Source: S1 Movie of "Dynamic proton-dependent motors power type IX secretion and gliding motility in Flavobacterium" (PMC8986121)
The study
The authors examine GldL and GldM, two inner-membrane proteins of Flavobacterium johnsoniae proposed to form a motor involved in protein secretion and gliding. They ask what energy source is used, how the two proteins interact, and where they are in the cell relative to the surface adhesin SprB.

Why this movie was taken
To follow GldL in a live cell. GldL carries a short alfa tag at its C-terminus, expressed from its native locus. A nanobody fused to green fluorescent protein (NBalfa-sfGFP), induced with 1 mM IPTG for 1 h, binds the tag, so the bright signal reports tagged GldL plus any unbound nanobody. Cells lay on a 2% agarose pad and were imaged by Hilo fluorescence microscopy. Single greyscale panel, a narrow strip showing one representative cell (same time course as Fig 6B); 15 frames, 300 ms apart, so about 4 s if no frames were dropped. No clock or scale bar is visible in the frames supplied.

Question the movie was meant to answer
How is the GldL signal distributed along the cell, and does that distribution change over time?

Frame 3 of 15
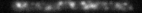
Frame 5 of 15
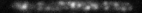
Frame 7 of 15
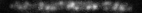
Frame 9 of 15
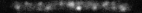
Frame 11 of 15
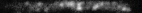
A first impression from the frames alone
GldL foci seem to build over several frames but be lost in one: a possible time asymmetry. Seen in frames: the focus near the dimmer pole strengthens and tightens through frames 3-6, then is only weak patches in frame 7. The focus beside mid-cell strengthens through frames 7-10, splits in frame 11 and is nearly gone in frame 12. The focus at about two fifths of the length strengthens through frames 9-13 and is absent in frame 14. Established: passive diffusion in and out of a site at equilibrium should look statistically the same played backward. Inference: slow recruitment followed by sudden release would point to a driven or cooperative process, for example motors joining an outer-membrane ring one at a time and coming off together. The notes describe each event but not this shared shape. Counterexamples exist: the mid-cell focus gains abruptly at frame 12, and a compact focus beside it appears and vanishes suddenly around frame 5. Bleaching or a change of depth could also produce a sudden loss.

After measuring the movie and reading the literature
Slow-build, sudden-loss spots likely reflect dye bleaching
In one bacterium, bright spots of a motor protein brightened slowly and dimmed suddenly more often than the reverse; fading dye plus a display brightened to compensate can produce this one-way pattern in simulations, so it is not evidence for driven assembly and release.

The tests that would decide this question cannot be run here: raw stacks, more cells, lower light, fixed cells, a proton-gradient inhibitor, a gldM mutant. What follows concerns one cell.

The reader proposed that GldL, the inner-membrane part of the gliding and secretion motor, gathers slowly at sites and leaves suddenly. Two of three named sites show that shape: near the dimmer pole and at two fifths of the length, peaks climb over four or five frames, then fall to 0.47 and 0.48 in one. The third takes two frames (0.83, 0.49), and most of its loss appears in neighbouring strips, suggesting movement. Over the whole cell, losses are sharper than gains (skew -0.38; -0.23 without the named sites). Forward events exceed reversed ones at all eight detector settings, from 5:0 to 5:3, but the detector was written after viewing and significance is only p about 0.02-0.08.

Irreversibility does not imply a driven motor, because bleaching is irreversible too. In-cell noise grows 2.8-fold while displayed brightness falls by about a third. The simplest reading is heavy bleaching with the display turned up. Against it, background noise rises unevenly and the passages I read mention no correction. With the smaller inferred gain removed, two builds are nearly flat and the third persists; with the larger, none builds.

Simulated reversible exchange without bleaching never reached the observed skew. With bleaching to 6% and 600 fluorophores, matching the movie's noise rise, 38% of runs reach the skew, 31% the event excess and 16% both. With 300 fluorophores the joint figure is 39%. But it is 6% with slower exchange, 1% if each moving unit carries five labels, and 0% with 1000 fluorophores. Bleaching is therefore sufficient in plausible settings, not shown to be the cause. Burst release gives stronger skew than observed, though weaker mixtures were not tried.

Fig 6B is the same cell. A split-Halo time lapse in the reviewer response shows a lasting focus but is too coarse to score. The paper reports static and moving foci and calls quantification difficult; no rise or fall times were found. The nearest ideas in print, cooperative flagellar stator binding and stalling Myxococcus motors, concern other machines.

Verdict: a weak, unreplicated asymmetry, most likely bleaching plus display gain, with local movement contributing. Driven release is about 8% likely. A light-dose series on raw data would decide.

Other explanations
1. Movement and merging of foci as the main cause, acting with bleaching (about 20%). For: at frames 11-12 the strip beside mid-cell loses 3013 units while the strips either side gain 1608 and 813 and the wider window loses only 1149; this also fits the sudden mid-cell gain at frame 12. Against: 2 of 3 losses have no matching neighbouring gain (polar -2822, wider -2765; two-fifths -2159, wider -3072). Passive movement alone is reversible.
2. Driven or cooperative recruitment then collective release (about 8%). For: bleaching simulations often give reversed events too, while burst models give few (burst 5.9 to 0.1, burst plus bleaching 5.7 to 0.5; real 5 to 0); 75% and 61% of burst runs reach the event excess. Against: real skew -0.38 is weaker than burst alone (95% -2.51 to -1.17) and near the edge of burst plus bleaching (-1.61 to -0.32); builds largely flatten after gain correction. Only one burst strength per model was tried; a weaker mixed model was not and could fit.
3. Small depth changes or rotation out of the Hilo sheet (about 4%). Against: stable centre and width. Not excluded for single foci.
4. Chance or selection in one cell (about 8%). For: p about 0.02-0.08, post hoc detector, counts vary with setting. Against: skew stays -0.23 without the named sites.

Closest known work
Nearest: PMC8986121 (source, opened): same movie, static and mobile GldL foci; what it lacks is any rise/fall comparison, and that is all that is left here, one unreplicated asymmetry.
PMC8163892 (opened passages): flagellar stators bind stepwise and cooperatively, release at low load; similar idea, different motor, read from rotation speed, slow (about 0.08 per s).
PMC11444678 (opened passages): Myxococcus AglR motors move, stall in adhesion complexes and move on, by single-particle Hilo; no such asymmetry in passages read.
PMC12239597 (opened passages): GldL stationary relative to the gliding cell body, GldLM 5:2; no exchange kinetics found.
PMC13104615 (opened passages): review of GldLM as stators; none found.
PMC7871415 (opened passages): ImageJ bleach correction by ratio, exponential fit or histogram matching; such rescaling is routine, use here unknown.
PMC9120999, PMC6057877: abstract openings only.

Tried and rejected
Repeated frames, drift, gross defocus, saturation: not the cause. The three named sites alone: not sufficient, skew -0.23 without them. 'Lost in one frame' beside mid-cell: two frames and mostly redistributed. Reversible exchange without bleaching: 0% reach real skew. Purely immobile bleaching: too asymmetric, -0.95. Bleaching with 1000 or more fluorophores, 25% survival, or five-label units: joint match 0-1% where scored, so the bleaching account holds only in part of parameter space. My first wording, five events to none, was narrowed after other detector settings gave up to 3 reversed events. Literature searches found no such report; title/abstract search only.

